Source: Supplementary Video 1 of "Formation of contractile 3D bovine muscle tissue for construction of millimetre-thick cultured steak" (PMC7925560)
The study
The authors grow three-dimensional muscle tissue from bovine myocytes isolated from commercial fresh beef, as a step towards cultured steak. Cells are mixed into a hydrogel (collagen, or fibrin with Matrigel) and set between two anchors 7 mm apart, giving a fibre-shaped tissue held at both ends. It is kept 2 days in growth medium, then 12 days in differentiation medium, with or without electrical pulses for 2 h per day from day 3 to day 14.

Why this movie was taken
It belongs to a test of how such tissues behave when electrical pulses are applied under the microscope (pulse settings given in the paper: 1 Hz, 2 ms, 3 V/mm). It is one of a pair of movies; the caption does not say which gel or culture condition this one shows. It appears to be a single transmitted-light view with no fluorescent marker: the brown horizontal band is taken to be part of the fibre-shaped tissue. No scale bar, clock or pulse marker is visible in the frames supplied, and the playback speed is not stated.

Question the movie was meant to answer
Does the tissue move during the recording, and if so, where, how far and with what timing?

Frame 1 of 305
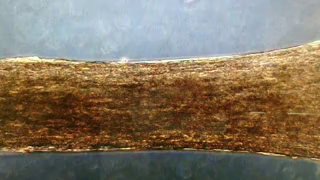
The tissue is a strip of bovine muscle built from myocytes in a hydrogel and held between two anchors. In such constructs, the cells pull on the gel and compact it; because the ends cannot move, tension builds along the long axis, and myoblasts typically align with it and fuse into multinucleated myotubes. That history fits what is seen here: a dense band with smooth edges, narrowest mid-length and flaring toward one end, with fine streaks running lengthwise. The streaks are probably aligned cells and matrix fibres, though without a label I cannot tell myotubes from gel or unfused cells. The darker core probably reflects a thicker, denser middle that passes less light.

The experiment asks whether this machinery can be driven. In mature muscle, a pulse depolarises the membrane, the sarcoplasmic reticulum releases calcium, and myosin pulls on actin in sarcomeres, giving a twitch; calcium reuptake then lets the fibre relax. At 1 Hz, competent myotubes should twitch once per pulse, shortening along the streaks and tugging on passive neighbours.

A single frame gives only resting geometry or one unknown moment of a cycle. The shape shows sustained compaction, which non-muscle cells can also produce, so it does not yet show excitability or working sarcomeres.

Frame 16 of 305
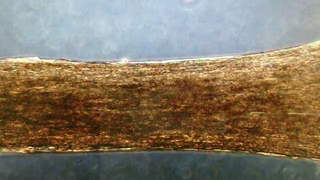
The tissue stays at rest over nearly all of this interval, holding its tension against the anchors without a visible twitch. Only the first two frames differ: the strip sits toward its upper margin by roughly 0.3% of its width, more in the narrow part than at the flare, and then settles. This may be the last trace of relaxation from a movement before the movie began, though it is close to the limit of what can be measured. From then on the irregularities along both margins and the lengthwise streaks keep their positions and spacing, and the slight changes in texture inside the dense core carry no coordinated shift along the fibre axis.

This stillness is what a balance between steady cell traction, matrix stiffness and the fixed ends would give, with no extra sarcomere force added. It does not show that the myotubes are inexcitable. The playback speed is unknown, and at an ordinary video rate these 15 frames would cover only about half a second, less than one 1 Hz cycle, so the tissue may simply be between pulses. Weak contraction deep in the tissue could also be absorbed by the surrounding gel. For now, this is a resting baseline.

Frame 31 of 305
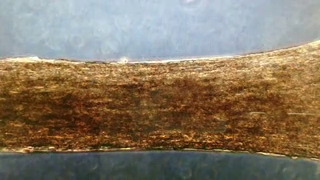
The tissue makes a brief, reversible movement that looks like a twitch. It is still through frame 23, displaced by frame 25 or 26, about three-quarters of the way back by frame 29 and at rest again by frame 31. The strip swings sideways toward its upper margin by about 6% of its width, both edges moving together with little change in width. The narrow part moves most and the flared end least. The strip also slides lengthwise away from the flare, by about a third of the sideways distance in the narrow part. The debris in the medium and the pale thread near the flare stay fixed, arguing against a jolt of the camera or dish; the thread therefore probably lies outside the tissue.

Probably many myotubes fired together, their calcium release engaging myosin, and calcium reuptake and elastic matrix then restored the strip. With both ends held, shortening could pull a slightly bowed or unevenly contracting strip sideways. The picture changes only about every third frame, so the true rise and any pause at the peak are not resolved. Without a pulse marker, one event cannot establish pacing, and a disturbance in the medium remains possible.

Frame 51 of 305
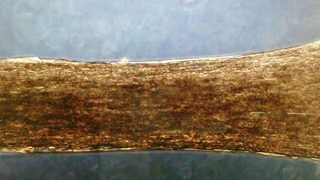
The tissue stays relaxed throughout this interval, with no second twitch. Both margins, the bead on the upper edge and the lengthwise streaks hold the positions they had regained by frame 31, and the small changes in core texture show no shared direction.

The strip therefore returned fully after its single movement and neither crept nor swung on afterwards. That fits a twitch in which calcium was cleared, cross-bridges let go and the stretched matrix pulled the strip back to its resting tension. It does not fit a sustained contraction or a lasting slip at an anchor. The absence of visible rebound suggests well-damped motion, but does not exclude a brief push from the medium.

A quiet gap of at least 20 frames does not contradict 1 Hz pacing: if playback is real-time at about 30 frames per second, the next twitch would be due around frame 56. A similar movement there, in the same direction, would favour paced contraction over a chance disturbance.

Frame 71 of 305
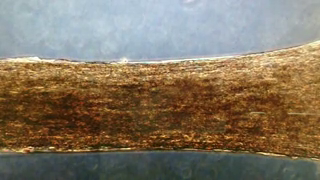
The tissue twitches a second time, and the repeat makes paced contraction the better explanation. The strip is at rest at frame 51, already moving by frame 54, furthest displaced at frame 58 among the frames seen, nearly back by 61 and at rest from 64 to 71. It repeats the first movement: both edges swing toward the upper margin by roughly a twentieth of the strip's width, the narrow part moves most, and the surface shifts slightly away from the flared end. Blurred streaks at frame 54 suggest fast motion during the exposure.

The two movements are about 30 frames apart, matching 1 Hz if playback is real-time at 30 frames per second. Probably each pulse depolarises many myotubes together, and calcium release drives a brief pull before reuptake and elastic matrix restore the strip. The shared direction probably reflects where contractile myotubes lie relative to the anchors. A chance disturbance is now less likely, but pulse-locked movement of the medium or electrodes is not excluded.

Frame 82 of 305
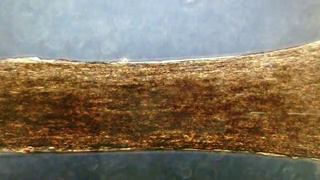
The tissue stays relaxed between twitches. Both margins, the bead on the upper edge and the lengthwise streaks keep their resting positions from frame 71 to 82, with no drift along or across the strip.

The second movement therefore left no residual displacement, like the first. Probably the myotubes clear their calcium well before the next pulse, so force does not add up from one twitch to the next; in skeletal muscle, summation needs pulses much closer together than 1 Hz. The strip also shows no small spontaneous twitches between the two large ones, which favours an outside trigger over self-driven firing, though weak activity in single myotubes could be hidden in the dense core.

The rhythm remains open. Movement began between frames 23 and 26 and again between 51 and 54, so a regular 30-frame cycle predicts a third onset at about frames 81 to 84. Rest at frame 82 is still compatible with that, and the next few frames are the test.

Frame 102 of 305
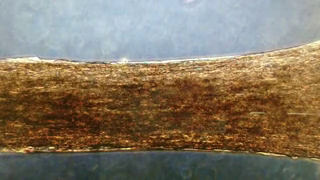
The tissue twitches a third time, on the beat predicted from the first two, which strengthens the case for paced contraction. It is at rest at frame 82, strongly displaced by 85, partly returned at 89 and at rest from 92 to 102. The direction and size repeat: both margins swing toward the upper side by about a twentieth of the strip's width, most in the narrow part, with only a slight lengthwise shift away from the flared end.

The strip moves out within three frames but takes longer to return. That asymmetry fits a muscle twitch: calcium release and cross-bridge attachment are fast, while relaxation waits on calcium reuptake, cross-bridge detachment and recoil of the viscoelastic gel. A damped passive strip pushed briefly could also recover slowly, so the shape alone is not proof.

Onsets stay roughly 30 frames apart with no obvious loss of amplitude, so the myotubes probably recover fully between pulses. Pulse-locked movement of medium or electrodes remains possible.

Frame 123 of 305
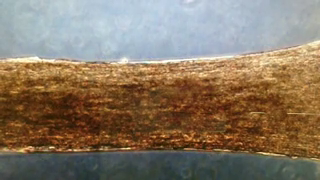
The tissue twitches a fourth time on the same beat, so the rhythm now spans three intervals without a miss. It stays at rest from frame 102 to 113, is displaced by 116, is about two-thirds of the way back at 119 and rests again by 123. Onsets remain 28 to 31 frames apart, a scatter no larger than the camera's three-frame refresh would produce by itself. The narrow part again swings toward the upper margin by about 6% of its width, with a smaller lengthwise slide away from the flared end.

This regularity suggests an outside pacemaker. Unlike heart cells, mature skeletal fibres are not coupled by gap junctions, so many myotubes pulling together, beat after beat, probably share one trigger, the applied field. Immature myotubes can be partly coupled, so self-driven beating is less likely but not ruled out.

The similar amplitude gives no sign of fatigue, missed responses or build-up of force over four beats. Proof of a muscle origin would still need a pulse record and a contraction-blocked control.

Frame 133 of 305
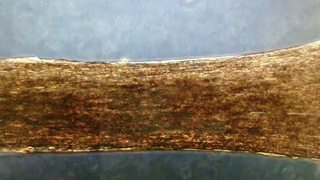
The tissue rests between its fourth twitch and the next expected one. From frame 123 to 133 both margins, the bead on the upper edge and the bright streaks along the lower edge hold their positions, and the small changes in core texture show no shared direction.

The strip has again returned to its earlier resting line, so four contractions have left no visible slack, lasting shortening or slip at the anchors. Resting tension is therefore probably set by the compacted matrix and steady cell traction, with each twitch adding only a brief, fully recovered pull. The pause also fits myotubes that stay quiet until triggered, although local twitches too small to shift the strip would not show.

If the rhythm holds, the next movement should begin at about frames 143 to 146; this quiet interval neither strengthens nor weakens the case for pacing.

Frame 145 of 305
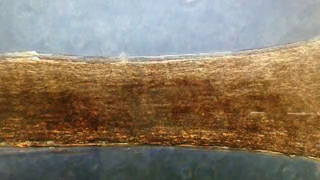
The tissue begins its fifth twitch on the predicted beat, at rest through frame 143 and clearly displaced by 145. Frame 145 shows the resting and the displaced outline together: two successive pictures are blended there, so the doubled edges are not thickening and do not measure the speed of the tissue. The displaced outline of the narrow part lies about 6% of the strip's width toward the upper side, and the lower margin at the flared end moves much less.

Four intervals now average about 30 frames, which fits 1 Hz if playback is real-time at 30 frames per second. Because the picture refreshes only about every third frame, the swing can only be said to take less than about 100 ms on that scale, plausible for calcium release and cross-bridge force rising nearly together in many myotubes. No creep precedes it, so slow cell traction cannot be the cause. A pulse-locked mechanical push could be equally abrupt, so onset speed alone does not prove a muscle origin.

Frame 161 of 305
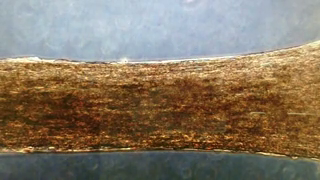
The tissue completes its fifth twitch, then relaxes and settles again under its resting tension. It is sharp and fully displaced at frames 146 and 147, about three-quarters of the way home by 150, and still from 153 to 161. On the way back, a clump on the lower edge of the narrow part also slides toward the flared end, reversing the lengthwise pull. The upper edge seems to lag at 148, but its doubled outline comes from blended frames, so I would not read this as thickening or uneven relaxation.

If playback is real-time at 30 frames per second, recovery takes roughly 150 to 250 ms. That is plausible for calcium reuptake and cross-bridge detachment, with the stretched gel supplying the recoil, though a damped passive strip could match it. The tissue shows no after-contraction or residual shortening. The next onset should come at about frames 173 to 176.

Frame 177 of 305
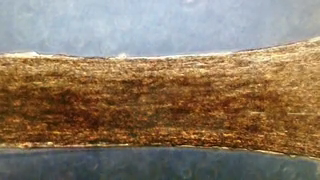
The tissue starts its sixth twitch on the expected beat. It rests through frame 172, is caught mid-swing at 174 and is strongly displaced toward the upper margin by 177, about a twentieth of the strip's width in the narrow part. At 174 the core streaks smear across the fibre axis, so the fastest movement is sideways.

The lengthwise component adds something about where force arises. The clump on the lower edge and the bead on the upper edge both slide slightly away from the flared end by similar amounts, while the lower margin at the flare hardly moves. The narrow segment therefore seems to be carried along rather than visibly shortening. Probably myotubes nearer the unseen anchor shorten more, and this stretch, with its flare, is pulled by them and gives slightly. Contraction here could still be held nearly isometric by the fixed ends.

Amplitude shows no obvious decline over six beats.

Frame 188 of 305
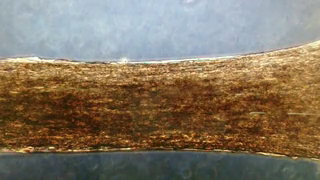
The tissue relaxes from its sixth twitch and returns to rest. Frame 179 again blends the displaced and returning pictures, so its blurred upper edge gives no sign of uneven relaxation. Both margins are nearly home by 180 to 181, and from 183 to 188 the strip and its streaks lie still. If playback is real-time at 30 frames per second, the whole twitch lasts about 0.3 s, so calcium reuptake and gel recoil would probably be complete well before the next pulse.

The bead and the lower clump both slide back toward the flared end, so the lengthwise pull is fully released. At the flare, the upper margin returns clearly while the lower barely moves. Sliding a widening region lengthwise spreads its apparent edges, which can partly mask sideways motion at the lower margin, though uneven contraction could also contribute.

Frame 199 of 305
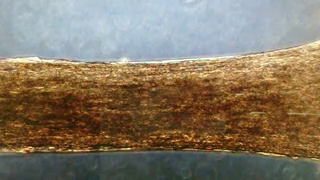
The tissue stays at rest between its sixth twitch and the next expected one. From frame 188 to 199 both margins, the bead on the upper edge, the clump on the lower edge and the lengthwise streaks near the flare hold their positions. The faint shifts in core texture show no shared direction.

The sixth contraction therefore left no slow creep behind, so the gel shows no delayed viscous recovery large enough to see here, and the resting tension looks unchanged after six cycles. The myotubes are probably quiet, with calcium back in their stores and membranes ready to respond again, though calcium and voltage are not measured and small local twitches could be hidden in the dense core.

Onsets so far predict the seventh twitch at about frames 202 to 205, so this pause fits the rhythm without adding new evidence for pacing or for a muscle origin.

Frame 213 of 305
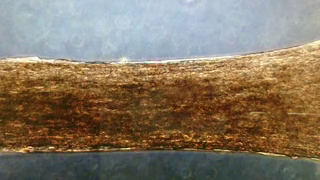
The tissue twitches a seventh time, on the predicted beat, and more of the relaxation is sampled this time. It rests through frame 201, is strongly displaced toward the upper margin by 204, is roughly 40% of the way back at 208 and is home by 211. Both margins move together, and the clump and upper edge slide away from the flared end, then return.

The strip shows no plateau here. Frames 204 to 206 repeat a single picture, and by the next new picture the tissue is already falling back. Force therefore probably begins to drop within about 100 ms of the swing, if playback is real-time at 30 frames per second, as calcium reuptake ends the brief activation and the gel recoils. The shape of the fall is sampled too coarsely to tell active relaxation from a damped passive strip after a short push.

Seven onsets average about 30 frames apart, with no obvious loss of amplitude. That supports regular pacing and fits 1 Hz on the same playback assumption.

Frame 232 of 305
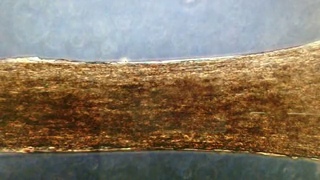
The tissue rests after its seventh twitch, holding its resting tension from frame 213 to 232. Both margins, the bead on the upper edge, the clump on the lower edge and the fine streaks at the flare keep their positions, and the small flicker in core texture has no shared direction.

The flare itself shows no slow lengthwise slide after being tugged. If this region gives slightly during each twitch, as I suggested, its matrix has recovered elastically, with no yielding large enough to see. The myotubes are probably quiet and ready to respond again, although small contractions balanced by the surrounding gel would not show.

The earlier onsets, spaced just under 30 frames apart, predict the eighth at about frames 231 to 234. Rest at 232 falls inside that window, so it is neither a missed beat nor new support for pacing.

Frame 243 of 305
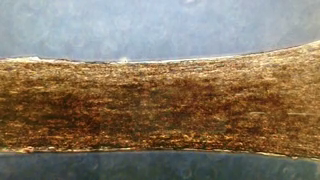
The tissue twitches an eighth time, so contraction keeps recurring without a missed beat. It is at rest through frame 234, fully displaced toward the upper margin by 236, about 70% of the way back at 239, nearly home at 241 and at rest by 243. Over seven intervals the spacing averages 30 frames.

The whole visible strip also slides away from the flared end and returns. The slide is nearly the same size everywhere in view, about 2% of the strip's width, which is roughly a third of the sideways movement in the far narrow part and more than half of it near the flare. The pull along the fibre is therefore not negligible, and because this stretch hardly shortens, it probably reflects myotubes shortening beyond the field of view. Frames 235 to 237 repeat one picture, so the equal displacement there does not show cross-bridges holding force. A pulse-locked mechanical push remains possible.

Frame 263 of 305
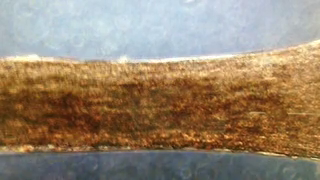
The tissue rests from frame 243 to 260, then starts its ninth twitch, caught mid-swing at 263. Core streaks smear almost straight across the fibre axis, most strongly in the narrow part far from the flare, while the flare stays fairly sharp. The margins have only begun to shift, by about 1% of the strip's width, so this is probably early force rise. Both surfaces and the core blur together, so the full thickness seems to be carried along, pivoting toward the flare; this does not show that myotubes at every depth are contracting.

The eighth onset came about 31 frames after the seventh and this one about 28 frames after the eighth. That is no evidence of an uneven beat, because the picture refreshes only about every third frame and can catch each twitch at a different stage: the eighth first appears at its peak, this one during its rise. Eight intervals still average about 30 frames, as a steady stimulator would give. Self-driven beating would have to be equally regular to match.

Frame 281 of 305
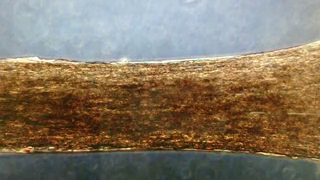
The tissue completes its ninth twitch and relaxes. The strip is sharp and well displaced toward the upper margin at frame 266, nearly home by 269 and still from 272 to 281. Both margins of the narrow part shift by about a twentieth of its width. The clump on the lower edge also moves away from the flared end by roughly a third of its sideways distance, then returns, so this beat carries the same lengthwise pull as the eighth.

The sharp streaks at 266 suggest the strip is briefly slow near its peak, where cross-bridge force and gel tension would roughly balance. Probably calcium reuptake then lets force fall and the matrix recoils, since most of the return happens between one new picture and the next, about three frames.

The similar amplitude and complete return fit myotubes that recover well before each beat. They do not separate a stimulator from self-driven beating. The tenth onset is expected near frames 290 to 293.

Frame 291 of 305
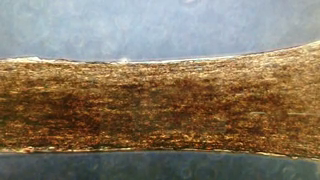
The tissue stays relaxed between its ninth twitch and the next expected one. From frame 281 to 291 both margins, the bead on the upper edge, the clump on the lower edge and the lengthwise streaks hold their positions, with no creep ahead of the next beat. Nine contractions have left the resting line unchanged, so the matrix still carries the tension and the anchors show no sign of slipping.

Rest at 291 falls inside the predicted window, so it is not a missed beat. The current interval is already at least 28 frames, so the rhythm shows no speeding up, as unstable self-driven beating might show. Steady pacing sampled by a slow camera remains the simplest explanation, though regular spontaneous beating is not excluded.

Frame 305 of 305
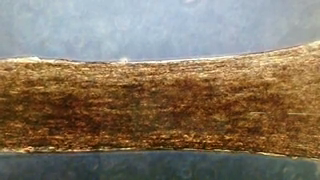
The tissue twitches a tenth time, inside the predicted window, then relaxes fully before the movie ends. It is already swung toward the upper margin at frame 293, still well displaced at 296 though slightly past its furthest point, over 90% home by 300 and at rest from 303 to 305. The lower clump also slides away from the flared end by about a third of its sideways distance, then returns.

Frames 296 to 299 repeat essentially one picture, so the apparent hold and sudden drop are not features of the muscle. Laid over one another at a single period of about 29.9 frames, the ten beats trace nearly one curve: the strip swings out in under three frames, stays near its furthest point for only about one, is half back about three frames after the peak and is within a few percent of rest by six. If playback is real-time at 30 frames per second, that is a rise under 0.1 s and recovery in about 0.2 s, which fits a rounded twitch with fast activation and slower calcium reuptake and gel recoil. A damped passive strip after a brief push could look similar.

Ten onsets show no visible fatigue, missed beat or lasting slack. The myotubes therefore most likely contract together under pacing, at 1 Hz on that assumption. Without a pulse record or contraction-blocked control, spontaneous beating or pulse-locked mechanical movement remains possible.

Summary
Bovine myocytes in a hydrogel form a compacted strip under tension between two anchors. When many myotubes are excited together, calcium release should let myosin pull on actin; calcium reuptake and elastic matrix then restore the strip. Calcium and voltage are not measured here.

The strip makes ten brief, reversible movements, first seen at about frames 25, 53, 84, 114, 145, 173, 204, 235, 263 and 293, averaging about 29.9 frames apart; frames 1 and 2 may hold the last trace of an earlier one. The picture refreshes only about every third frame, so intervals of 28 to 31 frames fit one steady period. Overlaid at that period, the beats trace nearly one curve: out in under three frames, near the furthest point for about one, half back about three frames later and almost home by six. Between beats the tissue lies still, and its resting line returns to within about 0.1% of the strip's width, so there is no visible slack, creep or anchor slip. If playback is real-time at 30 frames per second, this is a 1 Hz rhythm of roughly 0.2 to 0.3 s twitches. The companion movie shows another tissue moving at the same spacing, about 30 frames, but roughly ten times less. Two tissues sharing a rhythm makes paced contraction the likeliest cause.

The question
The movie clearly shows that the tissue moves, but only partly shows why. The whole visible strip swings toward its upper margin, by about 6% of its width in the far narrow part, about 5% in mid-view and about 1 to 3% at the flare. It also slides away from the flare by about 2% of its width, nearly equally throughout the view. Debris in the medium stays fixed, so the camera and dish did not shift. Without a scale bar, absolute distance is unknown. Frames 84 to 93 and 172 to 183 show the cycle best, and the kymograph shows all ten beats. Timing in seconds, response to pulses and muscle origin remain unproven without a frame rate, pulse record or contraction-blocked control. Spontaneous twitching occurs in other engineered muscle, such as human myobundles, where it is rarely seen beyond two weeks of differentiation (PMC4337710).

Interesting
1. The strip swings sideways and slides lengthwise as one body instead of visibly shortening. Myotubes may be unevenly distributed, or contract more beyond this view, pulling a bowed strip straighter. Sure of the motion, unsure of the cause. Test: image the full 7 mm, map strain, then stain sarcomeric actinin.

2. The strip falls back more slowly than it swings out, with no sustained hold; apparent pauses at the peak are repeated frames. This fits fast activation followed by calcium reuptake and gel recoil, but a passive strip pushed briefly could match it. Low to moderate confidence, given the coarse sampling. Test: high-speed imaging with a calcium dye and force sensor, while slowing the SERCA calcium pump.

3. The medium beside the strip brightens during beats, by up to about a third on the darker side. It is brightest when the tissue is most motion-blurred, rises again during the return and is near baseline in the sharp pictures at the peak. The companion tissue, which hardly moves, shows no such flash. Camera exposure or image processing is therefore likelier than a pulse-locked optical disturbance, with moderate confidence. Test: record a cell-free gel and a myosin-inhibited tissue under the same pulses, with fixed exposure and a pulse marker, and an unstimulated tissue to detect spontaneous beating.

